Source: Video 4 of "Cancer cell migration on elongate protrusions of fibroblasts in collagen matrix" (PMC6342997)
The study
The authors culture human cancer cell lines together with human fibroblasts, on flat dishes and in three-dimensional collagen gel, and test whether and how contact between the two cell types affects cancer cell invasion.

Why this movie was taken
It is one of a set of gel invasion assays using different cancer cell and fibroblast pairs. A mixed spheroid of A549 lung adenocarcinoma cells and OUS-11 fibroblasts (a line from non-neoplastic adult lung tissue) was embedded in collagen gel; no inhibitor or knockdown is described. A549 cells carry GFP (green); fibroblasts are unlabelled and seen only by phase contrast. Single panel, phase contrast with GFP overlaid. Filming began after 22 h of pre-incubation, one frame every 30 min; the printed clock runs from 0h00m to 20h00m. Arrows mark individual cancer cells the authors followed. Printed scale bar 100 µm.

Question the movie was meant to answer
How do the cancer cells and the fibroblasts each behave in the collagen around the spheroid over time, and how are their positions and movements related, if at all?

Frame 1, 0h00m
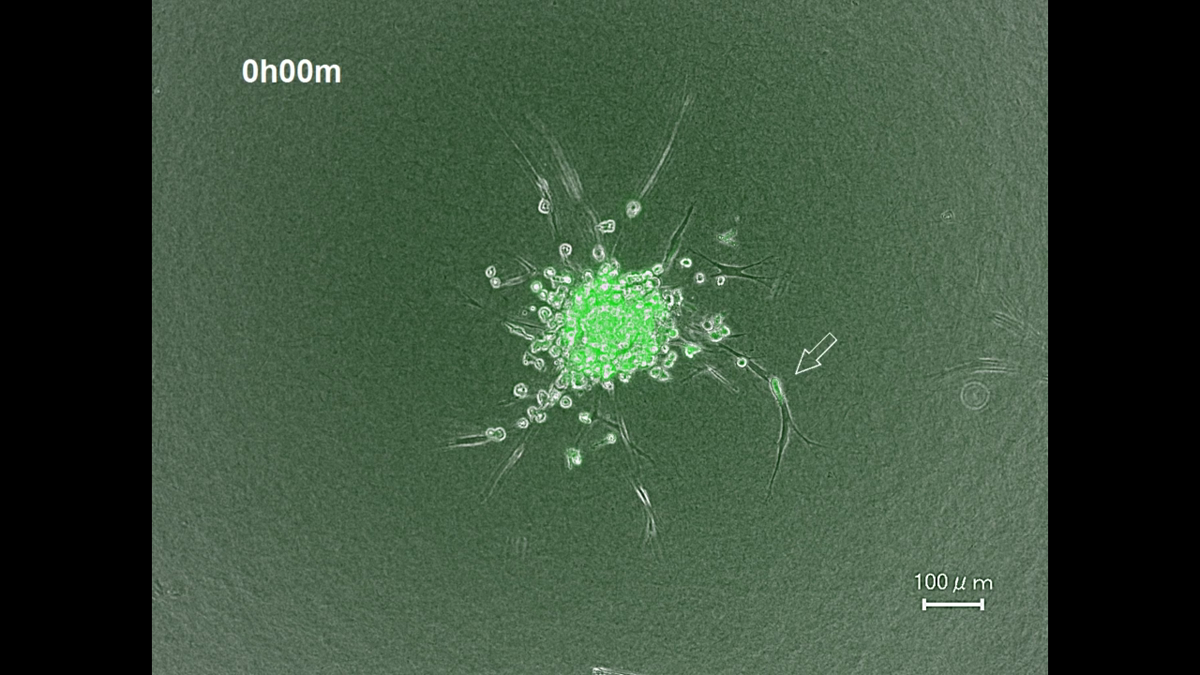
The mixed spheroid has already begun to invade after 22 h in the gel, and the fibroblasts reach furthest. GFP-bearing A549 cells pack its core, while long, unlabelled spindle-shaped cells, by their form OUS-11 fibroblasts, radiate into the collagen, some with tips nearly 300 µm beyond the edge. In other 3D cultures, fibroblasts crawl by gripping collagen through integrins, pulling with actomyosin and cutting fibrils with matrix proteases, which can leave aligned fibres and open tracks. A549 cells are epithelial in origin and could invade alone, follow such tracks, or hold directly onto fibroblasts; the movie tests whether the two cell types travel together.

Many small, rounded cells crowd the rim and lie scattered nearby, several beside fibroblast processes. Those with clear GFP are cancer cells; the dim ones are probably A549 too, but could be rounded or dying cells of either type. The arrowed A549 cell differs: about 200 µm out, it is stretched along a thin strand running from the spheroid, with forked processes extending beyond it. That fits a cancer cell lying on a fibroblast, though the processes could be its own. One frame shows association, not who leads or whether contact drives movement.

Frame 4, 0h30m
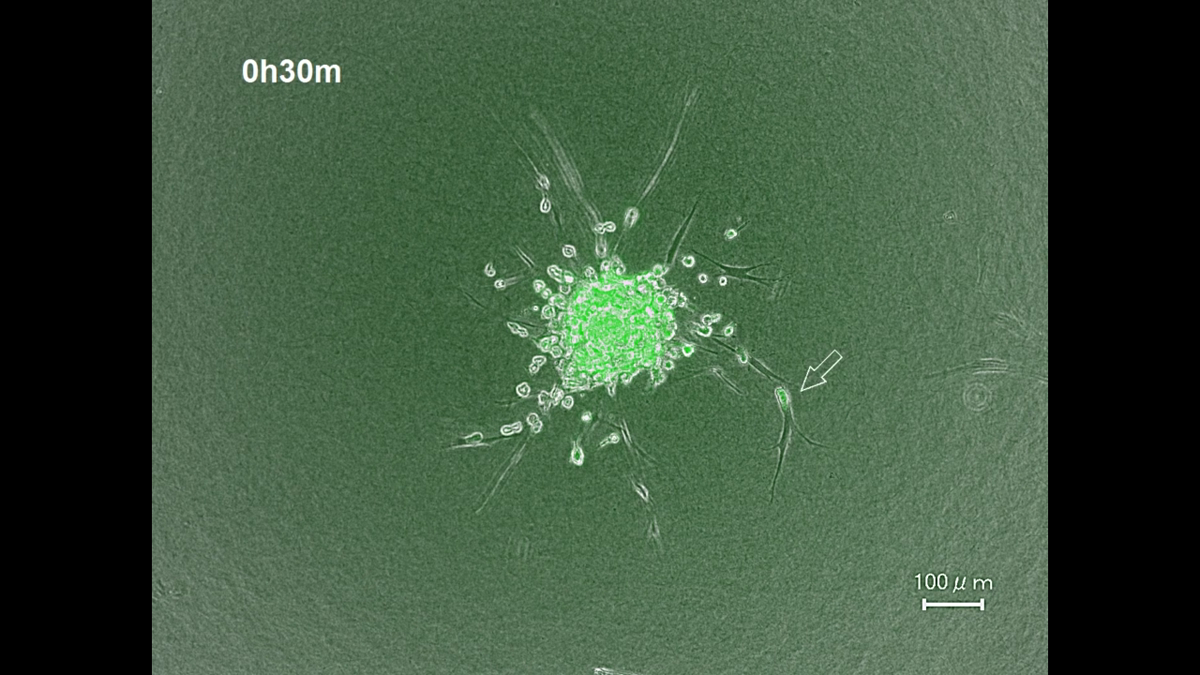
The arrowed A549 cell body moves roughly 10 to 15 µm farther out along its strand, becoming shorter and plumper, while the forked processes ahead of it stay almost in place. The gap between cell and fork therefore narrows. This fits a cancer cell sliding along a fibroblast that is holding the collagen, although a single cell hauling its body toward its own anchored processes would look much the same.

Behind it on the same strand, a cell that was round is now stretched lengthwise and shows GFP, so it is an A549 cell probably spreading on the strand, with no clear advance yet. The fibroblasts keep extending, most clearly on the lower left, where a tip reaches about 20 µm farther. Beside a neighbouring process there, a rounded cell also seems to shift outward, but 30 min between frames leaves its identity uncertain.

By contrast, two ragged GFP-bearing cells with no obvious fibroblast contact change shape but make little headway. Contact-guided movement is becoming plausible, but is not yet shown.

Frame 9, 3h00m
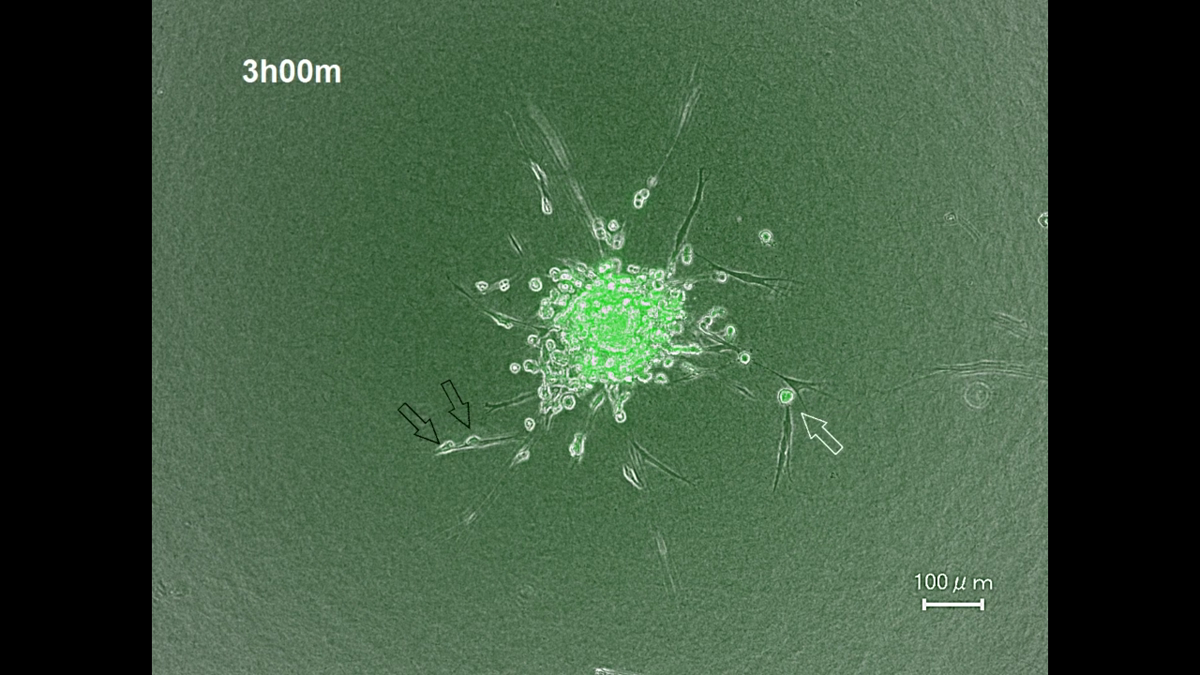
The white-arrowed A549 cell stops advancing while the fibroblasts around it keep remodelling. It drifts outward until 1h00m, falls back about 10 to 15 µm, is pinched into two GFP lobes by 2h30m and is rounded at 3h00m. Division is likely, though two cells pressed together could look similar. Beyond it, one branch of the forked processes withdraws by 2h00m, while the other beads and then straightens. These changes continue as the cell rounds, so the processes are more likely a fibroblast's than its own. A second fibroblast, the strand from the spheroid, pushes its tip roughly 60 µm outward and forks beside the cell, offering another surface. The A549 cell behind it on that strand rounds without clear advance.

Movement along a fibroblast is clearer at the lower left, where a black-arrowed cell travels roughly 45 µm outward while that fibroblast's tip gains only about 15 to 20 µm. It therefore seems to crawl along the fibroblast, perhaps using it as an adhesive track, rather than being carried. The second marked cell sits behind it, but its earlier position is uncertain.

One earlier reading needs correcting: the ragged GFP-bearing cell at the upper right does make headway, moving nearly 60 µm outward before rounding, with no visible fibroblast attached. Contact therefore is not obviously essential, although an out-of-focus process or a collagen track could be guiding it.

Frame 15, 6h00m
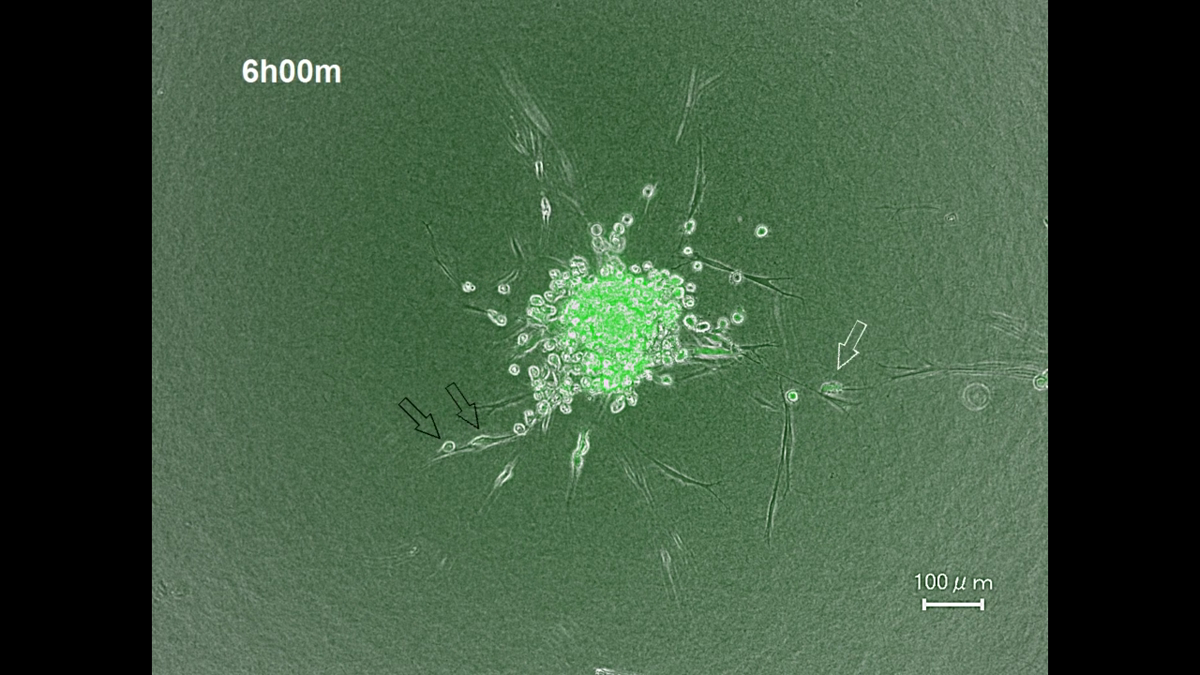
The white-arrowed A549 cell appears to divide, and one daughter changes fibroblasts. The rounded, still two-lobed cell lengthens by 4h00m and is clearly two smaller GFP-bearing cells by 4h30m. The A549 cell behind it was still about 100 µm back, so catching up is unlikely, though the early lobes leave the moment of division uncertain.

The daughters then part. One stays almost in place at the end of the downward-reaching fibroblast. The arrowed one transfers to the forked fibroblast beside it and reaches about 65 µm from its sister by 6h00m. That fork also shifts outward, so the cell may be crawling, riding, or both. From the opposite side, another fibroblast is growing inward from beyond the field edge; its tip comes to roughly 75 µm from the daughter, and a GFP-bearing cell is visible at its edge-ward end by 5h00m.

Contact does not guarantee progress. The lower-left marked cells draw together, then separate with almost no net gain. Above the spheroid, a fibroblast pulls its trailing process off a rounded cell and leaves it behind, probably because adhesion was weak. Toward the upper right, a GFP-bearing cell instead stays at the rear of a retracting fibroblast and shifts outward with it by some 70 µm, so hauling is possible there. The apparently unattached A549 cell keeps changing shape but hardly advances.

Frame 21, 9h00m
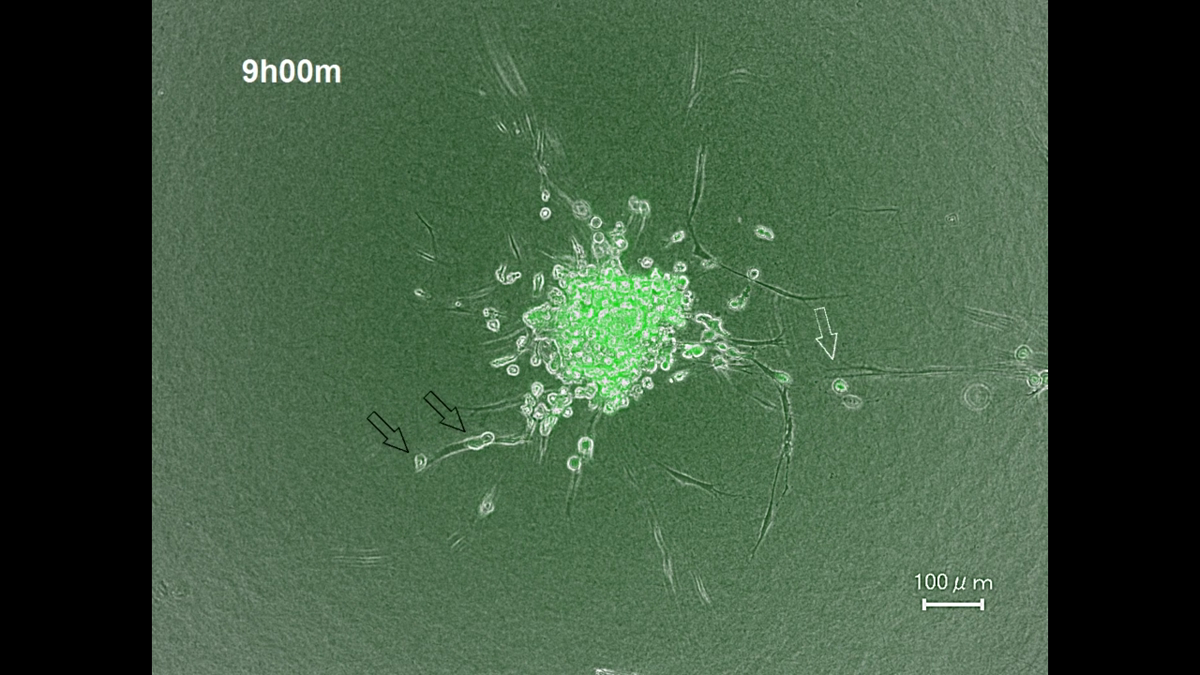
The fibroblast routes still carry cells, but movement along them runs both ways and often stalls. At the lower left, the leading marked cell travels about 50 µm outward, mostly before 7h30m, and stops near the fibroblast's tip, which gains far less. This strengthens the case for crawling along the fibroblast's surface. The cell behind slides back, then forward, with almost no net gain.

The white-arrowed daughter rounds and advances only about 10 to 15 µm as two fibroblasts pass each other around it. The outgoing fork that brought it here narrows to a thin strand beneath it, and part of that strand rounds up by 9h00m, so the cell has probably lost traction. The long process now running past on its other side is the fibroblast that has grown in from beyond the field edge, its tip advancing some 80 to 90 µm toward the spheroid in these 3 h. More GFP-bearing cells appear at the edge along its path, so it probably comes from another cell group. The daughter's sister begins to slide back toward the spheroid after 7h00m, stretching and gaining about 20 µm in the last half hour, so contact can guide movement without setting its direction.

At the upper right, a fibroblast tip extends about 75 µm while a dim rounded cell on it shifts about 30 µm outward, by crawling or being carried. The apparently unattached A549 cell beyond makes no net headway.

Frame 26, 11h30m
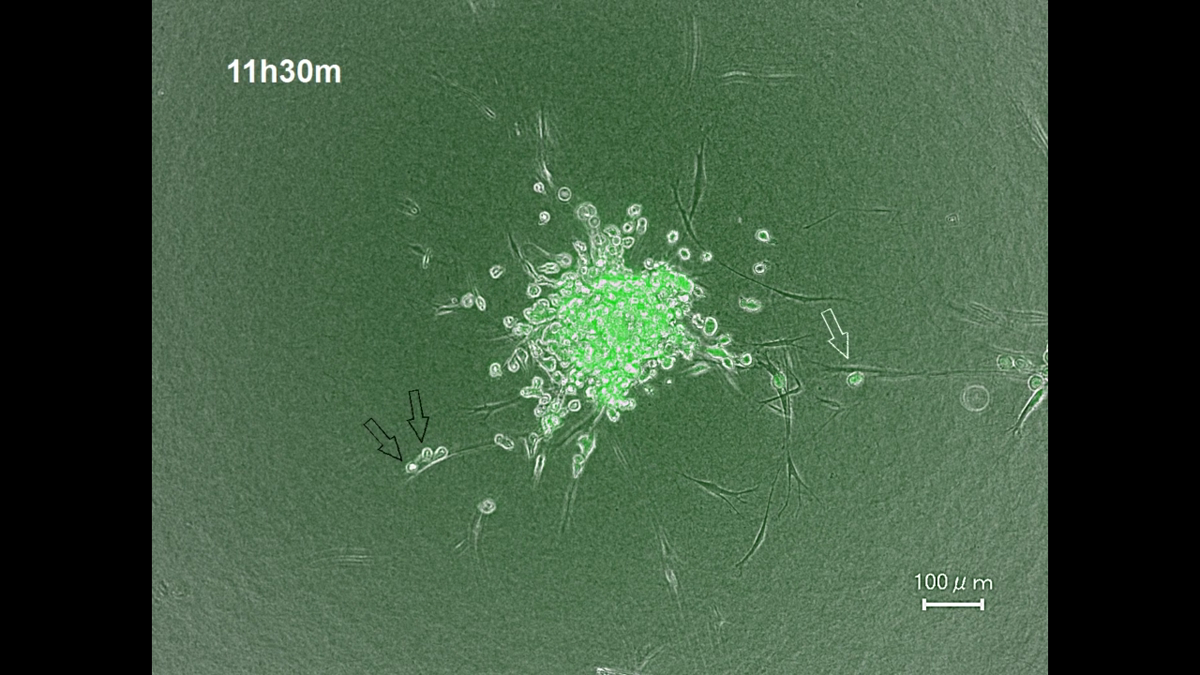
Individual cancer cells advance at different rates along the same fibroblast, the clearest sign so far that they crawl on it rather than being carried. At the lower left, the second marked cell separates from a companion and travels about 80 to 90 µm outward, until it nearly reaches the leader. The companion holds back until about 10h30m, then moves some 60 µm in an hour to join the file, while another rounded cell near the spheroid barely advances. The leader and fibroblast tip gain only about 15 to 25 µm, so the cells probably queue where their adhesive track runs out.

The white-arrowed A549 daughter changes fibroblasts again. At 10h00m it sends a protrusion to the long process that grew in from the field edge, and by 10h30m its body lies against it, about 25 µm from where it started, probably regaining traction. Its sister moves about 30 µm back toward the spheroid by 10h30m, then returns almost as far among crossing fibroblast processes, so it moves in both directions with little net change.

Contact also breaks: at the upper right, a fibroblast process moves away from the dim rounded cell and leaves it behind. A ragged GFP-bearing cell nearby shifts about 20 µm outward without visible contact, so limited independent movement remains possible.

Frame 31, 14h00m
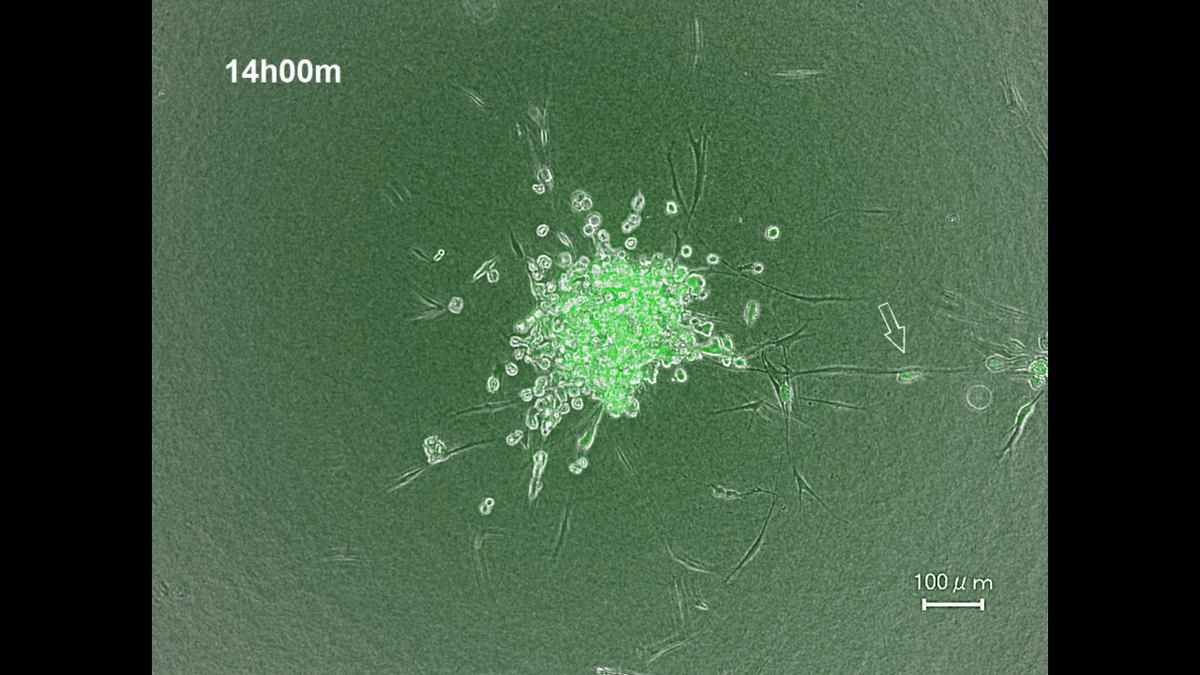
The white-arrowed A549 daughter resumes invasion, crawling about 85 µm outward along the long fibroblast process. It advances slowly at first, covers more than half of that distance in the last hour, and ends drawn out along the process, which looks like renewed traction. This fibroblast grew in from the field edge and its tip still points toward the spheroid, so the cell is travelling against the fibroblast's own direction. Towing by its advance would have moved the cell the other way, making crawling the better explanation. Its sister changes shape among crossing processes and drifts only about 20 µm outward.

At the lower left, the queue breaks up: the leader falls back by about 50 µm and the rounded cells gather into a compact clump, while the fibroblast tip reaches about 30 µm farther without them. Adhesion between the cancer cells may be outcompeting their grip on the fibroblast. The track therefore had not run out, as I suggested; these cells simply did not follow it.

Below the spheroid, one A549 cell becomes a rounded pair around 13h30m, probably by dividing.

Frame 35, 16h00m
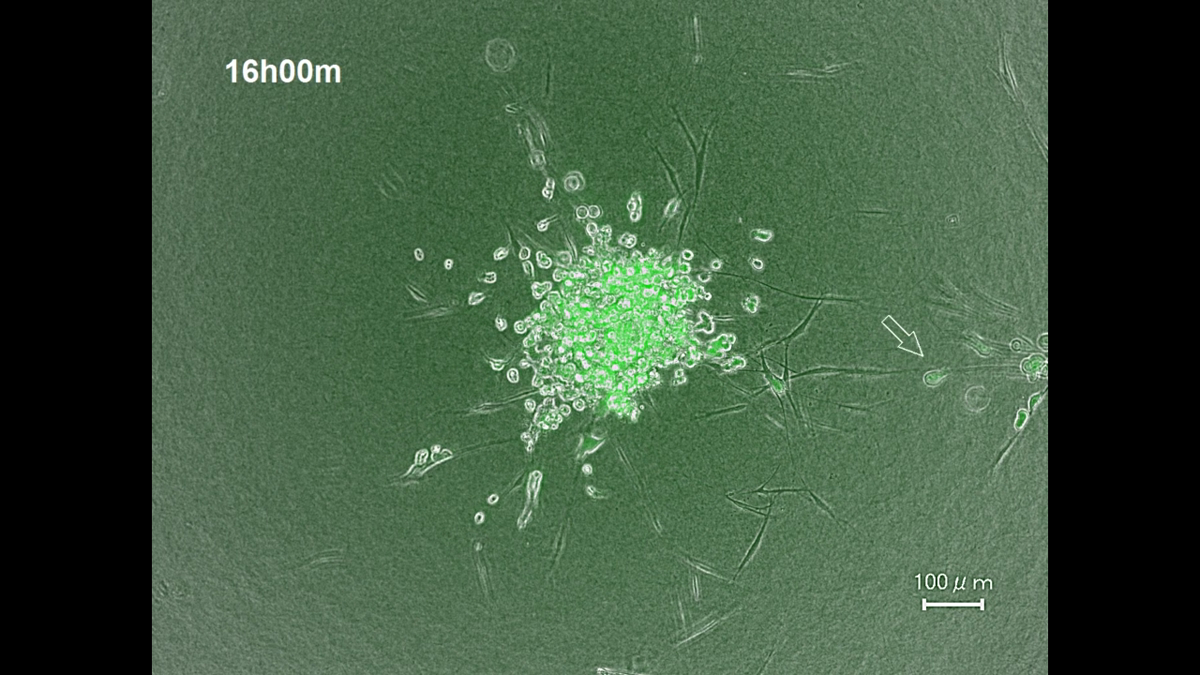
The white-arrowed A549 daughter keeps moving in bouts along its fibroblast process. It shortens and advances only about 15 to 20 µm by 15h30m, then covers roughly 25 µm in the last half hour, tapering outward, while the process persists on either side of it. This fits intermittent traction along a standing track. Its sister shifts about 20 µm back toward the spheroid, again showing that contact does not set direction.

At the lower left, the clump opens from 14h30m and its cells line up along the fibroblast again, with the front cell stretched outward. This weakens my suggestion that cancer-cell adhesion had outcompeted their grip on the fibroblast; the clump may have been a temporary pause.

Movement without visible fibroblast contact also continues. The rounded pair below the spheroid separates, probably as daughters, and left of the spheroid a dim rounded cell travels about 35 µm inward, away from a nearby fibroblast that stays behind. Collagen or unseen processes could still be guiding them.

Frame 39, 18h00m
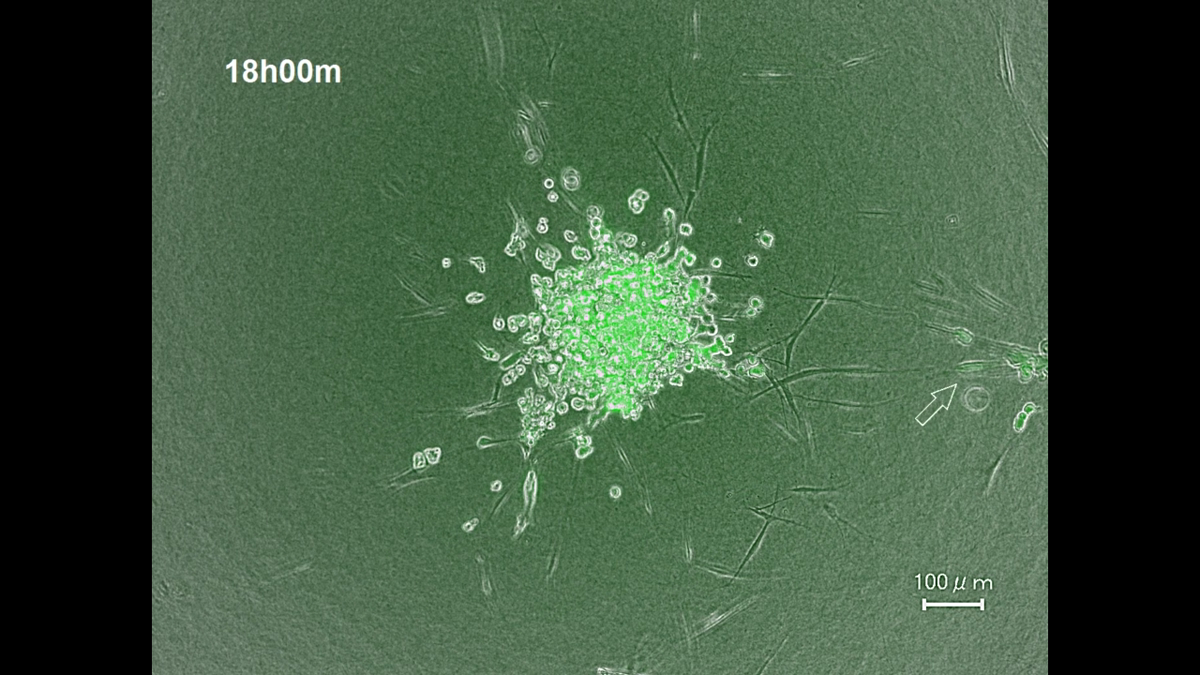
The two A549 daughters now diverge widely along fibroblast routes. The arrowed one advances about 20 µm by 17h00m, then its body pauses while a GFP-bearing protrusion stretches along the process, and it gains about 30 µm in the last half hour, approaching GFP-bearing cells ahead. On neighbouring processes, one of the cells from that field-edge group moves the opposite way, about 35 µm toward this spheroid. The arrowed cell's sister elongates and moves about 40 µm back toward the spheroid, then rounds beside another cell on the strand. Fibroblasts evidently offer a route in both directions, with traction probably gained and lost as the cells change shape.

At the lower left, one cell leaves the file and travels some 65 µm back along the fibroblast toward the spheroid, a thin process leading, while the others stay near the far end. This is strong evidence for crawling rather than towing. The remaining group shows about five rounded outlines at 17h30m, more than before, so some of its cells may have divided.

Below the spheroid, one presumed daughter rejoins a large GFP-bearing cell that has rounded up; the lobed group left afterwards could reflect division or simply clustering. The other shifts about 35 µm sideways without visible fibroblast contact.

